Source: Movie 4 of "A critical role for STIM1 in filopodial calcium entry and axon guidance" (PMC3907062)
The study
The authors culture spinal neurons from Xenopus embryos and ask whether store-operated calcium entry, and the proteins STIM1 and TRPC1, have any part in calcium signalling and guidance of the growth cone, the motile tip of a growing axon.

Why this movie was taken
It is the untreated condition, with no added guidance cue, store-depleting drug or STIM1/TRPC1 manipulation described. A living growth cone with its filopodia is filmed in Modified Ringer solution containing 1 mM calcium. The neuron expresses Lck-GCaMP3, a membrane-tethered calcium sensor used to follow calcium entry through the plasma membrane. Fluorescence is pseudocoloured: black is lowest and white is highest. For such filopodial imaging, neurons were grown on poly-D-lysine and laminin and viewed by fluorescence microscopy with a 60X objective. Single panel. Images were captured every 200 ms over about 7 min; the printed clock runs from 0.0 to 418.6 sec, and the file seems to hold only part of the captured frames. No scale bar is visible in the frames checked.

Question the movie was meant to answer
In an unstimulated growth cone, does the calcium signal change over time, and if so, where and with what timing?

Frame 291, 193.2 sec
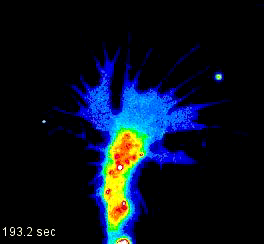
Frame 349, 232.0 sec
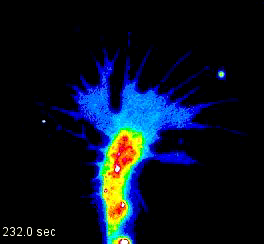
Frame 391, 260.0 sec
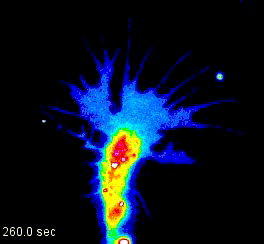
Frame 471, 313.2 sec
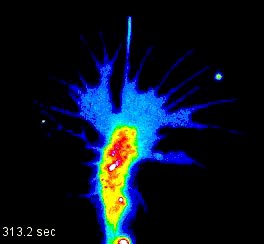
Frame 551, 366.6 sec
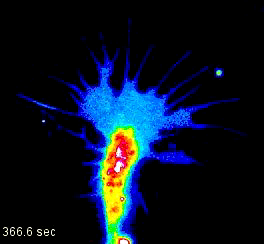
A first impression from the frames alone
A small precursor spot at a filopodium base precedes a calcium rise that invades the veil. Seen: Lck-GCaMP3 lights one filopodium base at 294.6 sec and weakens at 296.0 sec. At 297.2 sec the whole shoulder and its filopodia become intense, and the signal widens as a graded field until 301.2 sec. Every other event in this movie stays in a filopodium. Inference: the first spot looks like a subthreshold opening that was later amplified, by more channels opening together or by store release. This makes the filopodium base a possible gate between private filopodial signals and signals shared with the veil. One event cannot separate a true precursor from two independent openings at one site.

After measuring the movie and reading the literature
Flickering calcium source floods part of growth cone
In one event on one nerve tip, calcium rose weakly and then strongly at the root of one filopodium for about five seconds, and its spread into the neighbouring sheet looks like simple diffusion from that spot.

What cannot be settled comes first. This is one event in one growth cone, seen every 1.33 s, with no block of stores or channels. Its cause is untested.

What is seen: the base of one filopodium brightens at 294.6 s, weakens at 296.0 s and flares at 297.2 s, and the signal spreads into the front veil until about 301 s. The first spot is about 20 SD above baseline and the weak frame still about 13 SD, so calcium never went back to rest. The site is silent in every other kept frame. The first and main flashes share a core to about 0.3 um. The first spot is not private: it already covers about 14 um2 including veil. Spread to the forked veil and central domain is near noise. Veil flooding was 1 of 6 fast events in this movie.

How did the veil fill? A fixed point source with a free time course and diffusion of about 10 um2/s explains 93% of the squared signal and matches the distance profiles closely; uniform entry explains 35%. Moving the source several micrometres away spoils the fit. The source steps up 6- to 12-fold in this fit and 4-7-fold in a coarser one, and flickers while the veil climbs smoothly. Several results limit this. The fit is poor in the faint frames, the source could be up to about 2 um wide, and an entry front advancing slowly, up to 1 um/s, fits almost as well (0.92-0.93). Fast fronts fit worse. So passive diffusion is favoured, not proved.

Is a weak opening a general precursor? No. By one fixed rule, weak-dip-strong sequences occur in 9 of 111 events over five movies, and in 1 of 6 here. None of the others measured floods a veil this way. In the netrin movie one filopodial signal reaches its limb, without a separate precursor. The STIM1-DN and TRPC1-MO movies gave 0 of 2 and 0 of 5, too few to mean much.

The source paper plots this cone in Fig. 4A but no region over this site; a small unremarked bump in its F3 trace is probably this event. It reports base initiation in a minority of entries, and Fig. 5, cited in the movie legend, shows STIM1 rather than calcium. It does not describe base-to-veil spread.

I conclude: a real, well-localised single event, best read as a flickering entry site at a filopodium base that feeds the veil mostly by diffusion. A "gate" opened by recruitment remains possible but has no test here.

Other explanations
1. Local amplification at the source by store release or calcium-recruited neighbours (the first reader's gate), about 18%. For: step of several-fold at one site; signal not back to baseline at f445. Against/untested: no block of stores or channels; more openings in one cluster would look the same; weak-dip-strong occurs in only 9 of 111 measured events, so a weak opening is no general precursor.
2. Regenerative spread through the veil, about 10%. A fast front is disfavoured (2 um/s: best 0.868; 4 um/s: 0.814 in the fuller grid, although one setting with a later start gave 0.898 at 2 um/s, D 4). A slow front (0.25-1 um/s) with D 6-10 is not excluded (0.919-0.929) but is then mostly diffusion. A true nonlinear wave was not modelled.
3. Two unrelated openings at one site, about 6%. For: n = 1, coarse sampling. Against: site silent in all other kept frames.
4. Artefact (focus, splice, display), under 1%: localised, not saturated, no duplicated frames, and probably present as a bump in the authors' trace.

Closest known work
Nearest opened: PMC3907062 (the source): same cone, flickering filopodial entries, base initiation in a minority. New here: one base event measured as it feeds the veil, with a weak first opening.
PMC6685976 (opened, passages): Piezo1 calcium flickers, local entry sites with diffusive clouds in other cells. Same kind of local source; differs in cell, channel and no veil or filopodium-base question.
PMC4288706 (opened, passages): IP3-receptor clusters give short puffs and sustained releases; sustained ones can recruit neighbours. Same idea of variable openings at one cluster; differs in being store release, modelled with oocyte data.
PMC4061854 and PMC2638024 (abstracts in search only, not opened): slow growth-cone calcium waves; sparks that summate in arteriole muscle.
Recalled, not found in search, not tested: Gomez and colleagues 2001 on Xenopus filopodial transients may report spread into the growth cone; if so, little is left as new.

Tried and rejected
- First colour ramp was crude and its mask cut off the spot; not used.
- Precursor as a rule: rejected. By fixed rule it appears in 1 of 6 events here and 9 of 111 over five movies. My earlier remark that five other main-movie events lack it was miscounted: a check held four others plus one misplaced ROI; a check gives five others, none with it.
- Earlier wording that a wave is excluded was too strong: uniform entry is not a wave, and slow fronts still fit.
- The netrin and store movies are busy and move; some sites measured badly (e.g. netrin f507) and were not used in the argument. The knockdown event counts (2 and 5) may be shape change, so their zeros are weak. Frame-jump hits: 2 small in STIM1-DN, 0 in TRPC1-MO.
- S4 opened but not measured; S5 and S10 not opened. Sub-1.33 s origin and front speed not testable.

